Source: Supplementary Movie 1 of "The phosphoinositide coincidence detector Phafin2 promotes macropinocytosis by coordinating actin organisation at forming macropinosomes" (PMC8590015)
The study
The authors use live imaging of cultured human cells to study macropinocytosis, the uptake of extracellular fluid by membrane ruffles that fold into cups and close into large vesicles (macropinosomes). They ask what Phafin2, a protein with lipid-binding PH and FYVE domains, does in it.

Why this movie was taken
It is part of the first description of where Phafin2 is found in living cells. hTERT-RPE1 cells (human retinal pigment epithelium) co-express Phafin2-GFP (green) and MyrPalm-mCherry (red), a plasma membrane marker. No knockout or inhibitor is mentioned for this movie; the general methods say cells were given hepatocyte growth factor just before imaging to stimulate macropinocytosis. Left: both channels merged. Right: Phafin2 alone (top, green) and MyrPalm alone (bottom, red), apparently an enlarged part of the same field. Images were acquired every 3 s, and the printed clock runs from 0 to 177 s. Images were deconvolved. No scale bar is visible in the frames supplied.

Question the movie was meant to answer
Where and when does Phafin2 appear, relative to the membrane marker, as macropinosomes form and change over time?

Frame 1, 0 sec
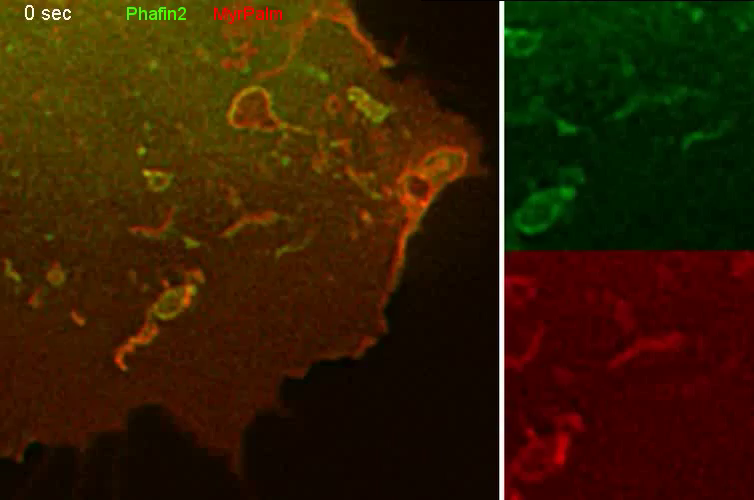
This RPE1 cell is drinking fluid at its thin margin. In cells stimulated with HGF, Met signalling through PI3-kinase and Rac typically drives actin to push up membrane ruffles. These fold into cups, seal, and release macropinosomes, which shed their cortical actin, change their phosphoinositides and mature into endosomes. MyrPalm, anchored by its lipids, marks plasma membrane and the vesicles made from it. Phafin2 is cytosolic until something recruits it. FYVE domains generally read PI3P, an early endosome lipid, while a PH domain could recognise another phosphoinositide, so Phafin2 might join membranes at more than one stage. The movie can test that by following single vesicles from birth.

Uptake is already under way. At the cell edge, thick MyrPalm-rich folds surround rounded compartments, probably ruffles or cups, though one plane cannot show whether they have sealed. Further inward, Phafin2 outlines several vesicles, including an oblong one with relatively little MyrPalm and a large teardrop-shaped one still rich in it, with a thin membrane tail. These are probably macropinosomes of different ages. Some short, curved membrane folds also carry Phafin2, weakly. Its diffuse signal rises toward the cell interior, probably reflecting thicker cytoplasm. Order of recruitment cannot be read from one frame.

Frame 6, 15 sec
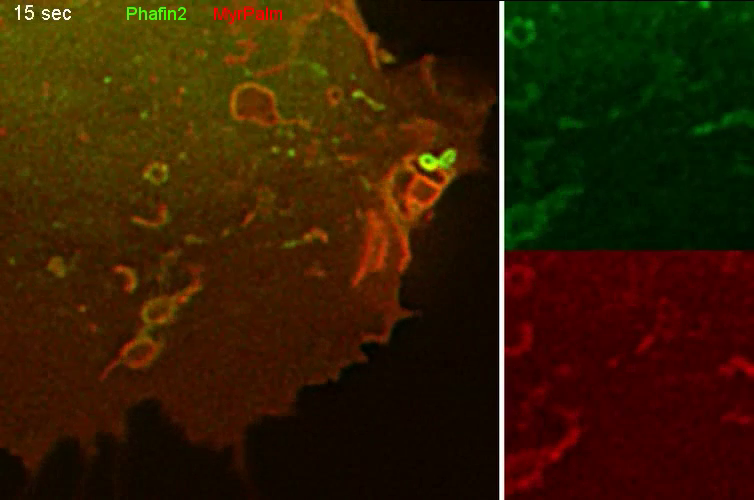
The ruffle at the cell edge now gives the first view of Phafin2 recruitment. At 0 sec, its MyrPalm-rich membranes carry little concentrated Phafin2. By 6 sec Phafin2 begins to gather among the folds, at 9 sec it outlines two small rings, and by 15 sec they are the brightest Phafin2 structures in the cell. The larger compartments beside them remain MyrPalm-rich with little Phafin2, so plasma membrane or curvature alone does not recruit it. A local lipid change, probably around sealing, would explain such fast, selective binding, although one plane cannot show closure, and the lipid could be something other than PI3P.

The margin also advances and raises fresh folds behind it, so uptake continues. Further inward, the oblong vesicle dims in Phafin2 and shrinks in this plane, while the fold beside it rounds into a ring. That dimming could be Phafin2 leaving or the vesicle moving out of focus.

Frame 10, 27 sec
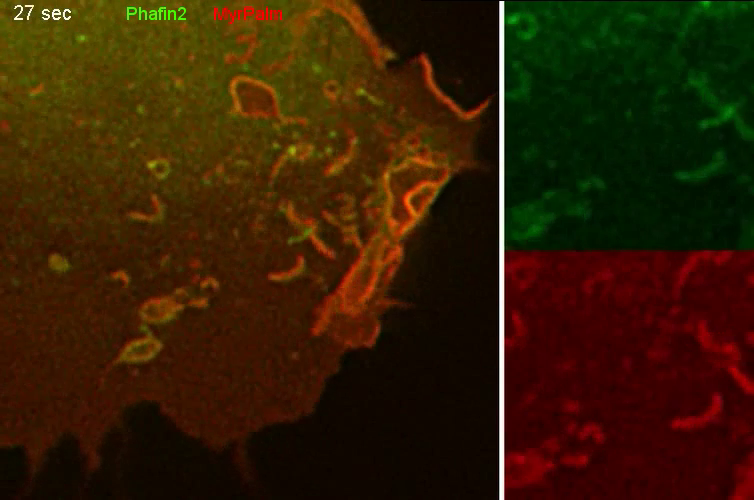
Phafin2 recruitment at the ruffle proves to be a pulse. The two small rings fade sharply by 18 sec, leave only traces at 21 sec, and have lost their bright coat by 24 sec, so gathering and release together take about 15–20 sec. Small MyrPalm-marked rings and folds persist at the same site, so Phafin2 is probably leaving the membrane, although movement out of the plane could contribute. Release this quick suggests a short-lived lipid signal. Other work reports that Phafin2 holds nascent macropinosomes by reading PI4P with its PH domain and PI3P with its FYVE domain together (PMC10178739), so losing either lipid could release it.

Further inward, the lower of the paired vesicles, which has just rounded up from a fold, takes on Phafin2 more gradually. Its coat roughly doubles from 15 to 27 sec while MyrPalm holds nearly steady, so Phafin2 is being recruited to existing membrane soon after apparent closure, but far more slowly than at the ruffle. The upper, oblong vesicle keeps a modest coat, and the membrane strand attached to it appears in pieces in this plane.

The ruffle meanwhile lengthens along the margin, and new curved folds appear behind it. Its large compartments still lack a pulse, so they may remain open.

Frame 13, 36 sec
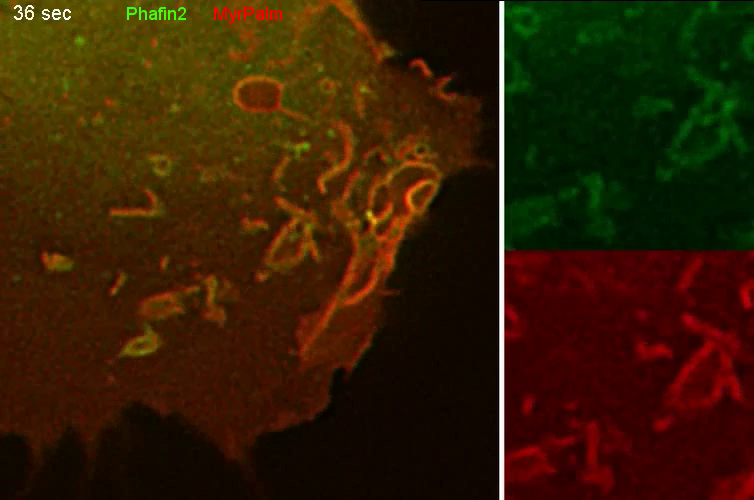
The cell is now building a cup from a dorsal fold just behind the ruffle. A short curved fold bends into an L by 30 sec, and by 33–36 sec it and neighbouring folds frame a roughly triangular space, probably through actin-driven extension, though a gap below the plane could still leave it open. Phafin2 follows these membranes only weakly, without a pulse. That may be low-level binding or simply cytosol inside the folds, so cup shape alone does not trigger strong recruitment.

At the ruffle, a new Phafin2 spot appears at 33 sec where small folds meet and brightens by 36 sec, possibly the start of a second pulse. The large teardrop vesicle rounds up but keeps its tail and gains no clear Phafin2 coat.

The paired vesicles now diverge. The lower one keeps gaining Phafin2, while the upper one loses part of its coat with its MyrPalm rim intact, so Phafin2 is probably leaving it. The pieces of membrane beside the upper vesicle join into a hook by 30 sec, which fits one changing fold cut by the plane.

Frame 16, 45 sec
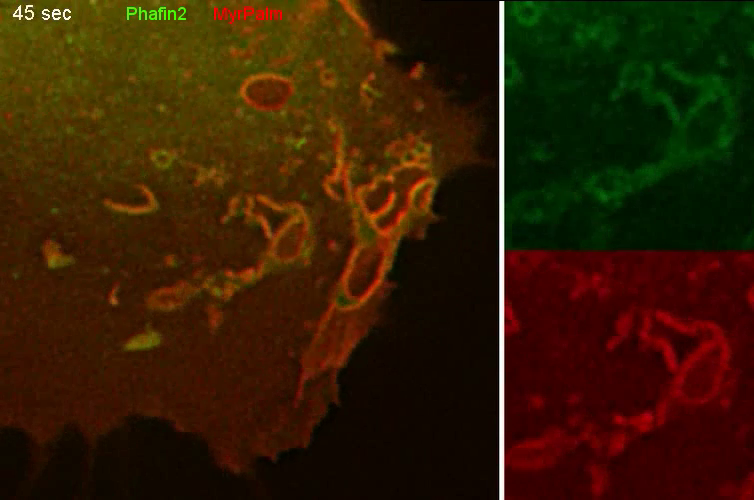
The cell reshapes two sets of folds into rounder compartments. At the margin, the long ruffle bows into a smooth oval by 42 sec, and behind it the dorsal fold's triangular space tightens into an oval ring. Neither gains a bright Phafin2 coat, so they may still be open or simply not yet at the recruiting stage. Phafin2 does fill small MyrPalm-poor wedges at the ends of the marginal oval. These are probably cytoplasm caught between membranes, which favours cytosol as the source of much of the weak signal along the folds.

The spot at the ruffle peaks around 36–39 sec and is gone by 42 sec, another brief Phafin2 event, though no ring resolves there. The teardrop vesicle loses its visible tail by 45 sec, consistent with detachment or with the tail leaving focus, and remains MyrPalm-rich without a clear Phafin2 coat. The lower paired vesicle keeps its Phafin2 while its lumen closes up in this plane, perhaps through shrinkage.

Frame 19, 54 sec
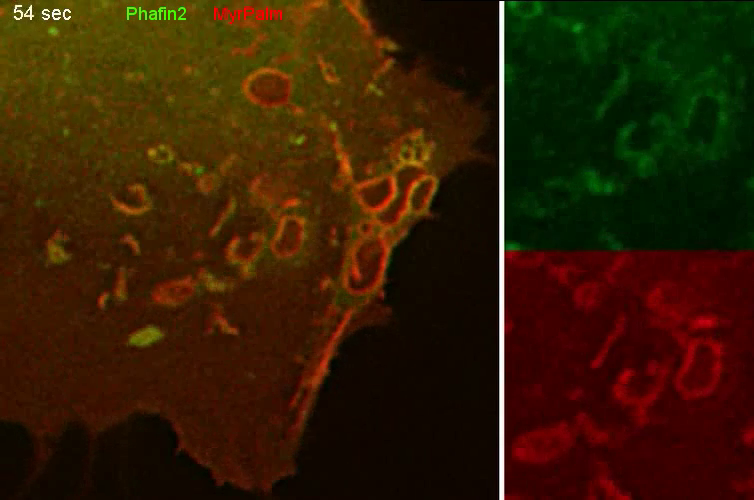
The cell is now separating a compartment from the dorsal folds that built it. The oval ring loses its visible links to neighbouring folds by 51 sec and stands alone, while the folds beside it blur into a patch, probably membrane tilting into the plane or sinking out of it. This fits a cup pinching free, but sealing above or below is unseen. Phafin2 surrounds the oval only as a diffuse halo, probably cytosol, with no bright coat, so if it has sealed, strong recruitment does not follow at once.

Next to it, another fold curls from a shallow arc into a nearly closed C by 54 sec, carrying modest Phafin2. At the margin, the ruffle sheet narrows to a thin MyrPalm-rich line, probably by folding back, and a fold appears inside the large oval. Phafin2 persists on the lower paired vesicle, unlike the ruffle's brief pulses. The teardrop vesicle again shows a short tail at 51–54 sec, so its earlier loss was probably a focus change, not detachment.

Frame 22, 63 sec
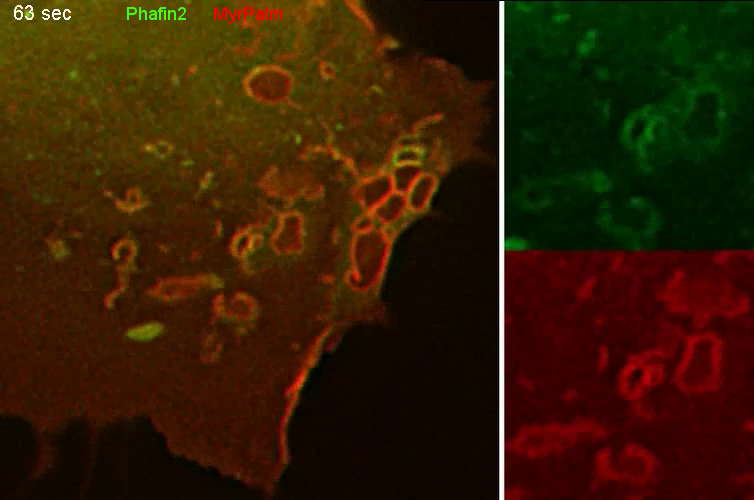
The cell repeats cup building at several sites at once. Behind the ruffle, the C-shaped fold closes into a small ring by 57–60 sec, and an initially straight fold nearby curls through a U to an open C within about 6 sec. That speed suggests active, probably actin-driven bending. Phafin2 outlines the new ring more distinctly by 63 sec, but far short of a bright pulse, while the detached oval beside it still has only a halo. Closure in this plane therefore does not predict strong recruitment.

At the margin, a new membrane wall splits a large compartment into two, probably as folds meet, and all of these compartments stay MyrPalm-rich. Next to them, Phafin2 concentrates on a cluster of small rings, which resolves into stacked ovals by 63 sec. This is renewed recruitment near the earlier pulses, so the ruffle end may favour it. The teardrop vesicle's rim now looks slightly richer in Phafin2, perhaps the start of later recruitment, and the lower inner vesicle keeps its Phafin2.

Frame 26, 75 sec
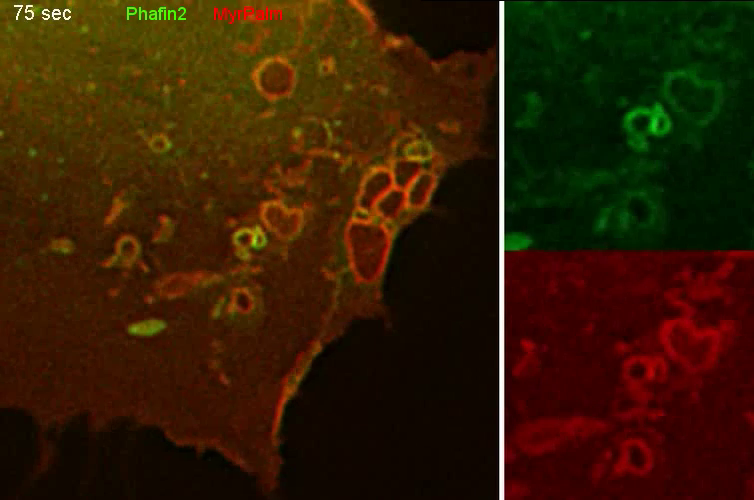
The cell now shows a Phafin2 pulse on a compartment followed from its birth as a fold. The small ring that closed from the C-shaped fold carries only modest Phafin2 through 69 sec. By 72 sec it and the small loop pressed against it light up sharply, and they stay bright at 75 sec. MyrPalm does not rise to match, so Phafin2 is being recruited rather than membrane piling up. The jump comes within one 3 s frame, some 12–15 sec after apparent closure, which refines my earlier note: closure may precede recruitment, with a delay. True sealing and a resulting lipid switch are probable triggers, but neither is visible.

The neighbouring oval stretches, then indents into a heart shape with a thin Phafin2 outline but no pulse. A MyrPalm strand now meets it, so it may not have pinched free. The other open C closes by 66 sec and tightens into a small ring, still without a pulse. At the margin, the stacked ovals lose Phafin2 as they rearrange, while the inner vesicle keeps its Phafin2.

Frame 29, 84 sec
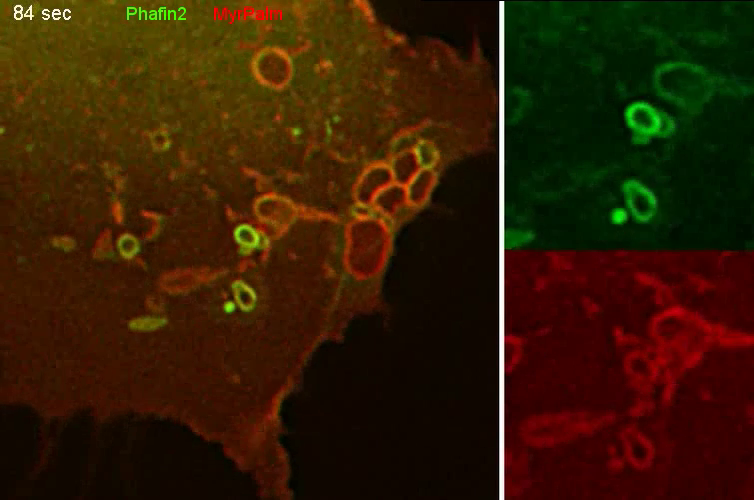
Phafin2 recruitment now repeats on separate compartments, each on its own schedule. The small ring that appears to have formed from the other C-shaped fold has only a diffuse Phafin2 halo at 75–78 sec. By 81 sec the halo gives way to a tight coat, bright by 84 sec, while MyrPalm barely changes. That is roughly 15–18 sec after apparent closure, close to the earlier ring's delay. A compact structure beside it, perhaps a tiny vesicle, brightens in step, hinting at a shared local trigger. The halo is probably cytosol in the enclosing ruffle, so its loss may mean the ruffle is collapsing as the vesicle frees itself.

Further inward, a ring that had membrane strands attached loses most of them and gains Phafin2, fitting recruitment after separation. The first pulsing ring does not simply hold its coat: it brightens again, by about half, between 78 and 84 sec, while its attached loop dims, so loading continues well beyond the initial jump. The former heart-shaped compartment instead connects to a long MyrPalm-rich fold and gains no bright coat, so it is probably still part of the ruffle network.

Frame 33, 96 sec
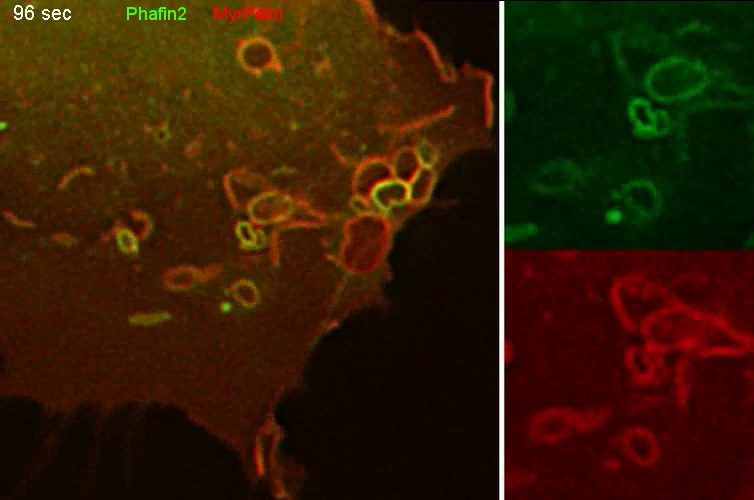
Phafin2 now leaves the compartments it recently coated, showing that release belongs to the pulse. The lower ring holds its coat until 90 sec, dims by 93 and keeps only a faint halo at 96, about 15 sec after recruitment. MyrPalm still outlines this ring clearly, so the vesicle persists in the plane and loses Phafin2, probably as a transient lipid is consumed. The upper ring stays bright until 93 sec, then fades sharply, a pulse of about 20–25 sec. It narrows and indents meanwhile, perhaps squeezed by cortical actin.

At the margin, one compartment in the MyrPalm-rich cluster begins gaining Phafin2 by 90 sec and is brightly coated by 93–96, while its neighbours stay nearly bare. The trigger therefore acts on individual compartments, consistent with separate sealing. The former heart-shaped compartment becomes a smooth oval with a modest Phafin2 outline, still surrounded by folds. A new fold lengthens and bends above it, and fresh ruffles thicken at the advancing edge, so uptake continues.

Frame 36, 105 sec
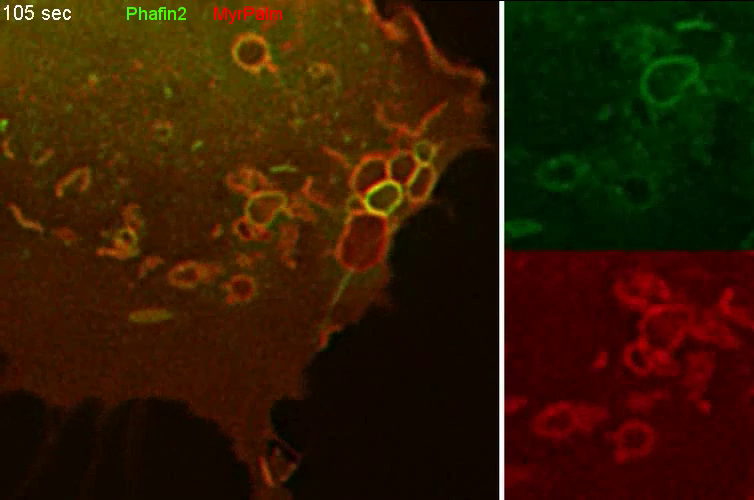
Phafin2 release now completes on several vesicles, each on its own schedule. The upper pulsing ring, already half stripped at 96 sec, halves again by 99 and is nearly bare by 105, while MyrPalm still outlines it. Its coat, fullest near 90 sec, has therefore gone within about 15 sec, as expected if a lipid is rapidly consumed. The compact structure by the lower ring dims slightly later than that ring, and the separate inward ring stays coated until 102 sec, then fades quickly after roughly 25 sec. The lower paired vesicle is also losing Phafin2, but far more slowly: its coat is now less than half of what it was at 75 sec, while MyrPalm falls much less. So coats of very different length all end.

Around the former heart-shaped compartment, the long folds crumple into MyrPalm patches, probably the ruffle collapsing. The oval keeps its steady Phafin2 outline but shows no sharp pulse. In the marginal cluster, the coated compartment smooths from an indented shape into an oval and stays bright, perhaps as cortical tension relaxes, while its neighbours remain weakly coated.

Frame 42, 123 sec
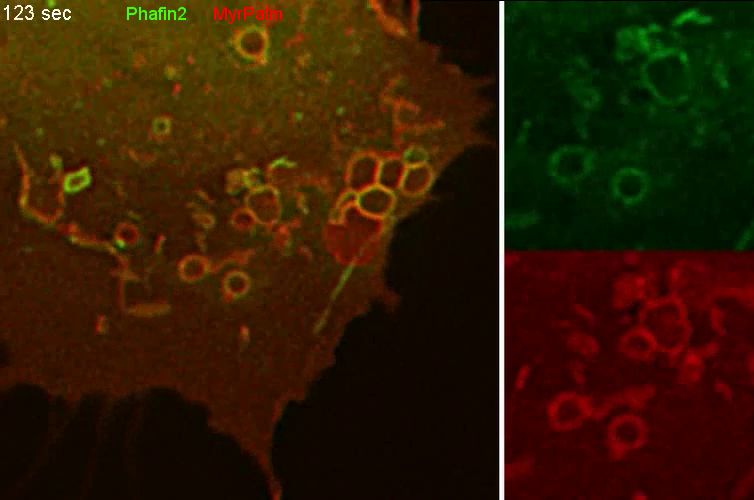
One vesicle that pulsed earlier now recruits Phafin2 a second time. The lower ring, nearly bare by 105 sec, regains an outline from about 108–114 sec and roughly doubles it by 123. This return is slower and dimmer than the first pulse, on membrane MyrPalm still marks. The upper pulsing ring has not followed: it sits against the outlined oval, MyrPalm-rich and almost bare. The vesicle beside the lower ring is instead the older upper paired vesicle, which had lost its Phafin2 by about 57 sec and carries a modest coat again. So does the large teardrop vesicle, now round. Two-stage binding suggests two lipid states: a brief one after sealing, then probably Vps34-made PI3P, which Phafin2 is reported to need on early macropinosomes (PMC8325962).

Other compartments are at the first stage. Deeper inside the cell, a fold closes into an elongated ring by about 111 sec, gains Phafin2 from 114–117 and is brightly coated and angular by 123. The coated marginal compartment meanwhile loses much of its Phafin2 after a pulse of roughly 30 sec. Its large, uncoated neighbour suddenly becomes a filled MyrPalm patch by 123, perhaps an open cup collapsing, or membrane tilting into the plane. A long new fold forms further inward, so ruffling continues.

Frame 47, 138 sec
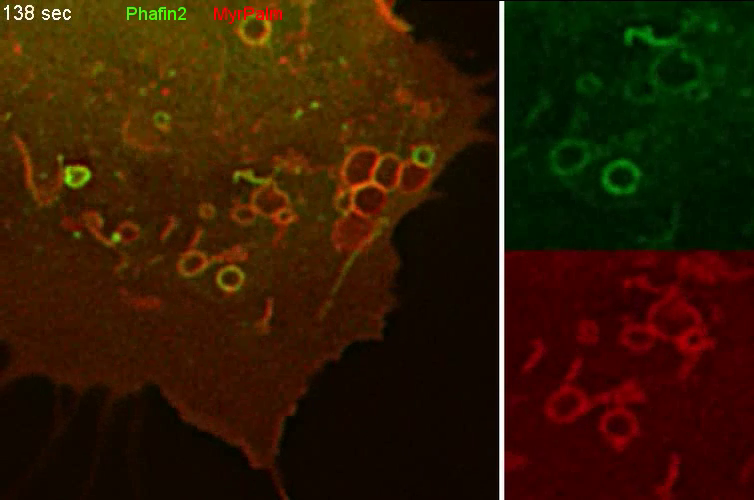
The lower ring keeps rebuilding its Phafin2 coat, which about doubles again by 138 sec into a strong, even outline. MyrPalm changes little on it, so this is recruitment to existing membrane. A rise over about 30 sec, against one or two frames for the first pulse, fits gradual PI3P build-up, probably by Vps34, though no lipid is measured here. The upper pulsing ring, flattened against the modestly outlined oval, shows only the faintest return, more than 30 sec after losing its first coat, so the gap between coats differs from vesicle to vesicle. The lower paired vesicle loses the last of its Phafin2 and by 132–138 sec is a bare MyrPalm lens, so a first coat can also be long and end gradually.

The deeper angular vesicle is brightest near 132 sec and rounds into a compact ring, perhaps as squeezing relaxes. In the marginal cluster the larger compartments lose most of their remaining Phafin2 but stay MyrPalm-rich, while a small ring at their edge keeps a distinct coat. The filled patch persists and shrinks, favouring collapse over a brief tilt.

Beside the oval, crumpled membrane thins into a wavy, Phafin2-rich strand, possibly a folded remnant or tubule. A small MyrPalm ring resolves on the oval's other side. The long inner folds fragment.

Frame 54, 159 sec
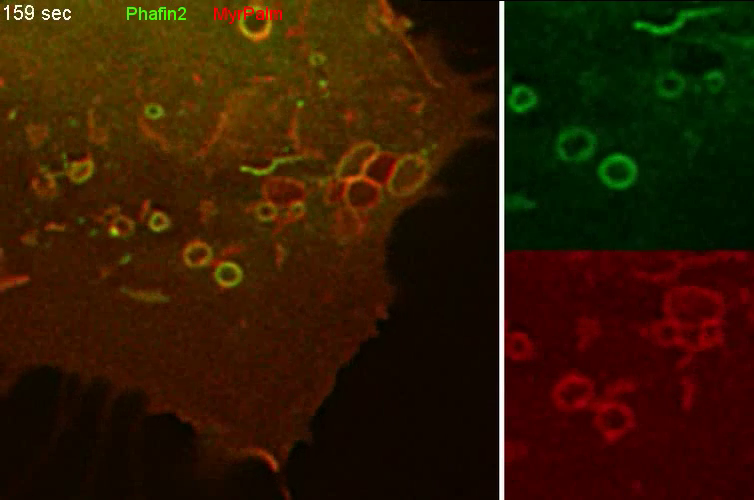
The upper pulsing ring now regains its Phafin2 too. It and a second small ring, both lying against the broad inner compartment, take on distinct if modest coats between about 141 and 159 sec, roughly 40–50 sec after the upper ring lost its first. MyrPalm does not rise to match. The lower ring stays strong, so this second phase is sustained, as expected of PI3P on an early endosome, and the older vesicle beside it brightens a little more.

First coats are still appearing and fading. To the inner side of these rings, a hook-shaped MyrPalm fold closes by about 150 sec and gains a coat at 156–159, a delay of under 10 sec. The deeper vesicle dims to under half of its peak by 159, some 40 sec after recruitment began. The lens-shaped paired vesicle, bare until 141 sec, regains weak Phafin2.

Vesicles may also be fusing. In the marginal cluster, the small coated ring and its MyrPalm-rich neighbour become one larger oval between 150 and 153 sec, with modest Phafin2 around the whole rim, although a shift in focus could hide a wall. The formerly outlined inner oval becomes two-lobed, then a single broad compartment, and loses its Phafin2. The wavy strand lengthens and smooths, keeping Phafin2, which fits a tubule or a folded remnant.

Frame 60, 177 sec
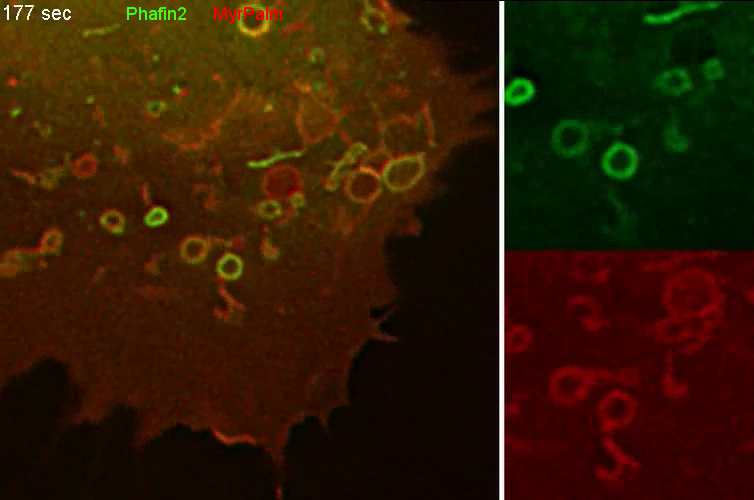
The cell ends the movie with vesicles at every Phafin2 stage. The vesicle formed from the hook-shaped fold intensifies its first coat, peaking by about 165–168 sec and staying bright to 177, while it becomes triangular and then narrows to an oval, probably squeezed by cortical actin. MyrPalm does not rise with it, so Phafin2 is being recruited to existing membrane. The deeper vesicle completes its release and is bare by 171–177. Second coats persist: still strengthening on the lower ring, lower and steady on the upper pulsing ring and on the older vesicle beside the lower one. The inner ring that pulsed at about 81–105 sec now carries a modest coat again, so the cycle repeats on a third vesicle. PI3P build-up probably differs between them.

At the margin, one large compartment collapses into a crumpled, Phafin2-rich outline between about 159 and 168 sec, while the fused oval near it gains Phafin2 around its rim. The broad compartment rounds up, MyrPalm-rich and bare. Having carried a coat earlier, it may be between phases rather than unsealed. The Phafin2-rich strand straightens as its MyrPalm signal weakens, which makes ordinary folded plasma membrane less likely. Next to the lower ring a new MyrPalm fold grows and forks with little Phafin2, and large folds rise near the margin, so ruffling goes on at new sites.

